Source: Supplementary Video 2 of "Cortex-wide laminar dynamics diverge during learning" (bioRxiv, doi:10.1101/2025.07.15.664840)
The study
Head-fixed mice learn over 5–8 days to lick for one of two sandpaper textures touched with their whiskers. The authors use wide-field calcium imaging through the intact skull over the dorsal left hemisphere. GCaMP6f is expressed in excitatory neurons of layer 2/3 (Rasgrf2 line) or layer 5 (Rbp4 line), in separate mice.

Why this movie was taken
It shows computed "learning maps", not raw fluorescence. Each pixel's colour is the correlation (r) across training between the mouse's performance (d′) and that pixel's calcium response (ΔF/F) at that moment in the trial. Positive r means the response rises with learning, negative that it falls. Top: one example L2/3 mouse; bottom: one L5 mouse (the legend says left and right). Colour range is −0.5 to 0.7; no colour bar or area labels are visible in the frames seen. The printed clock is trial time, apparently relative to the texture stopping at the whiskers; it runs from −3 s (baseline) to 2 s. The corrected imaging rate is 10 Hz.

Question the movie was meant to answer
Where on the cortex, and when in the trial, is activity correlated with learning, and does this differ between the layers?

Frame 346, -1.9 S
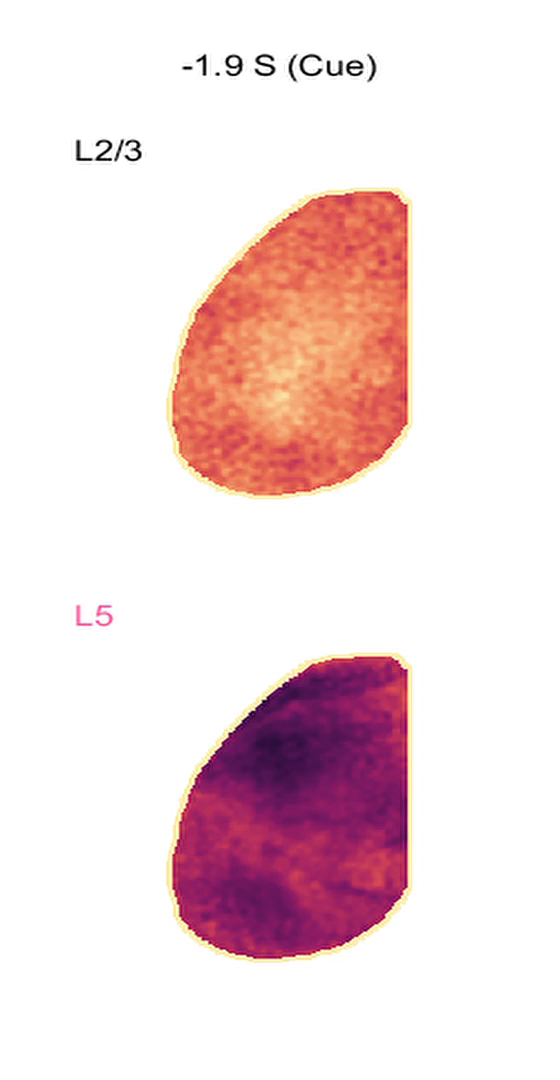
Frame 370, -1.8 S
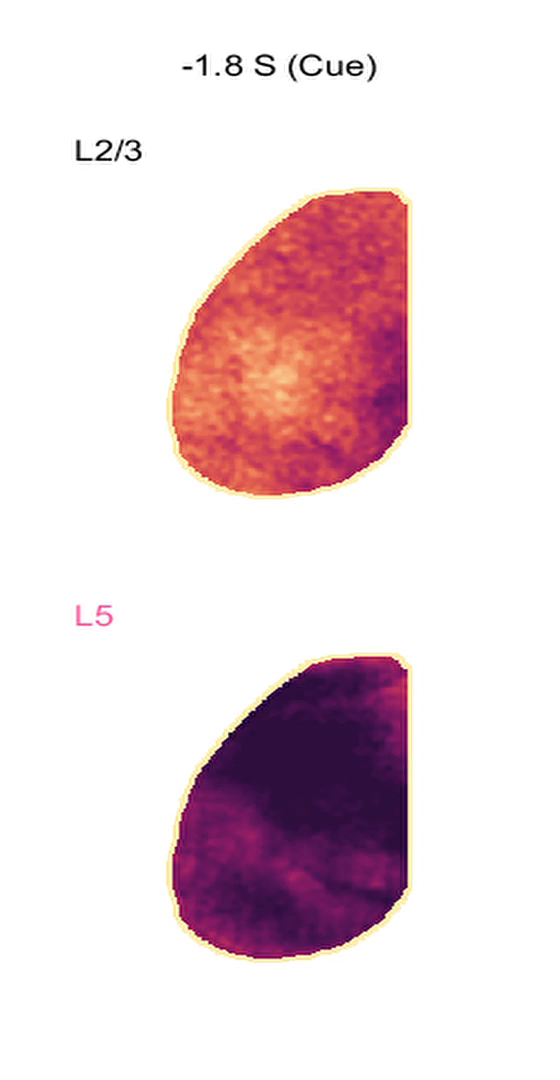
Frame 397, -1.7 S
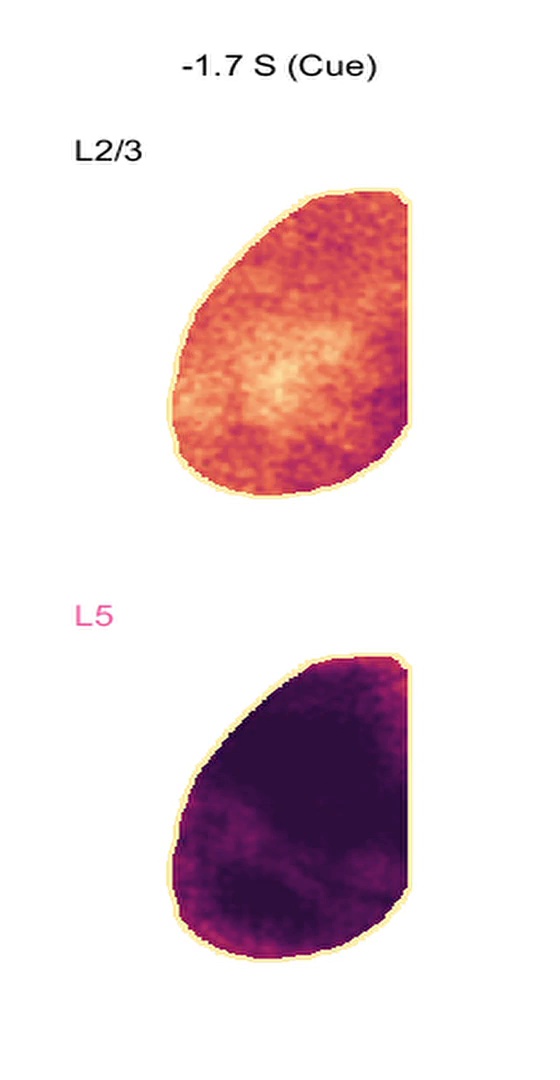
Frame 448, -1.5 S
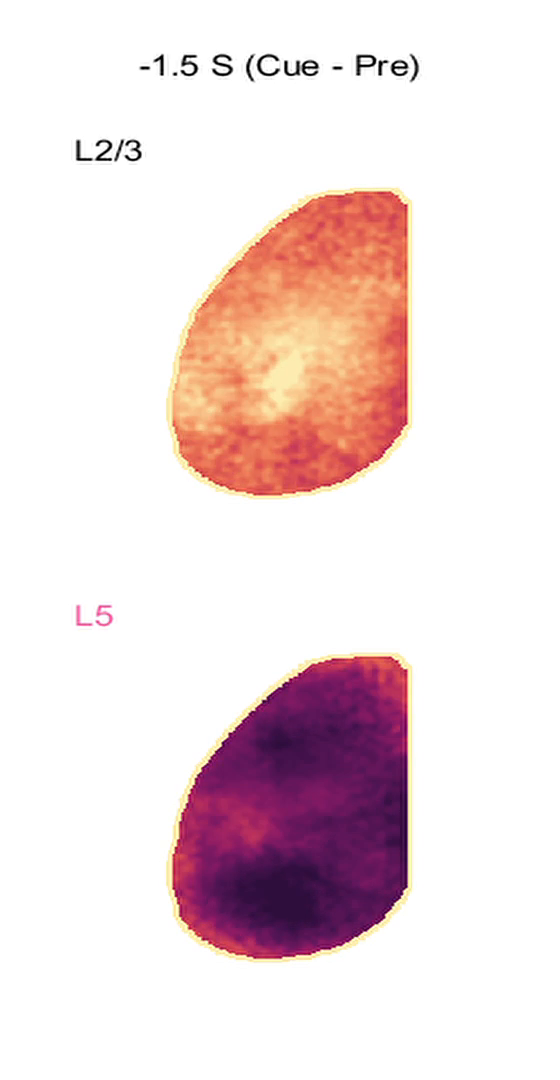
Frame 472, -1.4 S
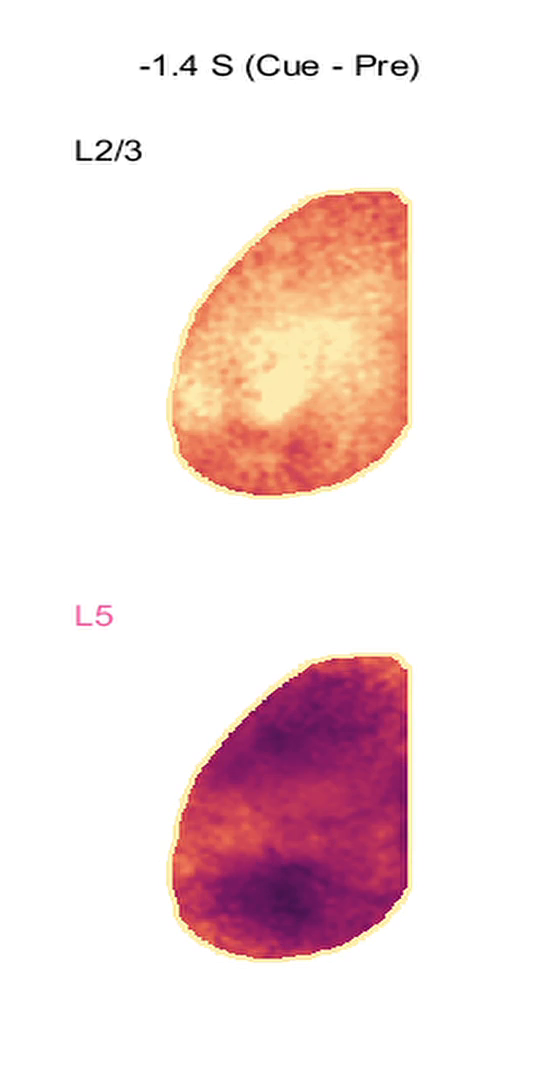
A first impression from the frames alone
The L2/3 learning hot-spot moves from parietal toward anterolateral cortex across the trial, while the L5 central focus stays put. Seen: the peak of the L2/3 link to d′ lies posterior-central at -1.9 to -1.4 s. It is clearly further forward and medial by -1.1 to -0.9 s, by very roughly a fifth of the hemisphere's length. After it drops at 0.3 s, the high is rebuilt as an anterolateral-central band that saturates by about 1.4 s. From -1.1 to 2 s the L5 central focus grows and shrinks around nearly one place. Known: L2/3 neurons project mainly between cortical areas. Inference: learning may strengthen a corticocortical relay (cue expectation, then body or whisker readiness, then choice or lick preparation) in L2/3, while L5 holds one sustained sensorimotor output signal. The notes describe each step but not the overall trajectory or its contrast with the fixed L5 focus. Two mice, saturated peaks and unlabelled areas limit it.

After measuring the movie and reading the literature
Upper-layer learning signal shifts forward during each trial
In one mouse, the upper-layer brain areas most linked to learning shift from back to front during a trial, but the limb area stays strongly linked throughout while its neighbours rise and fall, and the deep-layer map in another mouse also spreads forward by the end.

The decisive tests could not be run: no other mouse has a learning-map movie, the peaks are clipped, and there are no trial data from which to remove movement. Half of the contrast also failed. From -1.1 to 2 s the L5 high region shifts as far as the L2/3 one (AP range 0.190 and 0.183), because it spreads forward in 6 of 6 steps from 1.5 s. L5 is steadier only until 1.4 s.

The L2/3 shift itself is visible in the one mouse shown. All five cue steps lie behind all five pre-touch steps, and all ten steps from 0.6 to 1.4 s lie ahead of everything earlier. The order survives lower ceilings, though the late shift shrinks. The cue step is the weakest: the seven-mouse L2/3 average shows no significant rostrolateral effect then, and the expert-minus-naive maps do not shift between cue and pre (0.50, 0.49).

"Moves" overstates it. Hindlimb cortex keeps r of at least 0.5 in 36 of 36 steps from -1.5 s, while rostrolateral cortex falls from 0.67 to 0.02 and anterolateral motor cortex climbs from 0.08 to 0.66. Several maxima coexist. I could not formally exclude travel, since simulated travelling and fixed areas looked alike to my test.

The likeliest account is a task sequence through fixed areas that learning alters. Expert raw activity runs forward in both example mice, and correct-rejection trials look similar. The naive L2/3 path also runs forward but ends near the midline, so it is not identical.

Cause is untested. Movement around texture stop exceeds naive levels in 14 of 14 mice by eye, and the expert L2/3 movement map resembles the late learning map by eye, so movement may supply much of the late shift. It does not explain the early steps. A learned L2/3 relay is not supported: barrel-seeded links to late motor areas are stronger in L5, and trial-type discrimination appears earlier in L5.

The paper prints the same maps with outlines, the area averages, the shared limb profile and a rostrolateral-barrel-frontal sequence in both layers. A 2020 paper sharing its senior author reported a related learned L2/3 sequence. All that is left is a centroid measure in one mouse per layer.

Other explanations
1. Movement accounts for most of the later shift (about 50%; overlaps with the best explanation). Needed test, not possible here: regress movement from learning maps. For: by eye, expert exceeds naive movement around texture stop in 14 of 14 mice (Supp. Fig. 1b), and the expert L2/3 movement map is limb/frontal positive and posterior negative (Fig. 5b). Against: group L2/3 movement is lower at cue and flat at pre, so early steps are not explained; movement is similar between layers but maps differ.
2. L2/3 corticocortical relay strengthened by learning (about 10%). Needed tests: directed timing or perturbation; none exists here. For: L2/3 RL-pre and BC-early seed correlations with later areas (Fig. 6). Against: BC seed links to late motor areas are stronger in L5; L2/3 RL-seed motor correlation is flat after touch; forward order in raw dF/F is shared by layers.
3. Truly travelling focus (about 15%). Against: coexisting maxima, persistent hindlimb. Not excluded by the failed SVD test.
4. Clipping artefact (about 5% for the L2/3 order; about 30% for apparent L5 stillness). L2/3 order survives lower ceilings; L5 peak position inside large clipped areas is unknown.
5. Cue step is peculiar to this mouse or chance (about 50% for that step). For: baseline global r swings 0.08-0.33, no group effect, absent in Video 1 difference. Against: 5 of 5 steps agree, though neighbouring steps are not independent.

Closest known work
Nearest: PMC7142160 (Gilad & Helmchen 2020; passages opened). Same L2/3 line, task and d'-correlation maps; an auditory-RL-BC sequence builds with learning, RL highest in pre, many sensory and motor areas in stim (presumed motor-related). Differs: no L5, no separate late-stim frontal step in the passages read. Left as new: only a centroid comparison of one L2/3 and one L5 mouse.
PMC9991922 (Musall 2023; passages opened): pyramidal types differ cortex-wide and movements explain most variance; decision task, no learning maps.
PMC8285666 (abstract only): cortical sequence from whisker stimulus to delayed licking; no laminar learning maps.

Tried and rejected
SVD rank test of travelling versus fixed areas: failed its positive control. Clipping as cause of the L2/3 order: rejected by imposed ceilings. L5 fixed to 2 s: rejected, 6 of 6 late steps are forward. Cue step as a general effect: rejected, not in the group or in Video 1's difference. Video 1 as a replicate: rejected, probably the same mice; its colours were decoded to rank order only, with median mismatch 9-12 colour units. Area sites were placed by scaling the printed outlines, so are approximate.

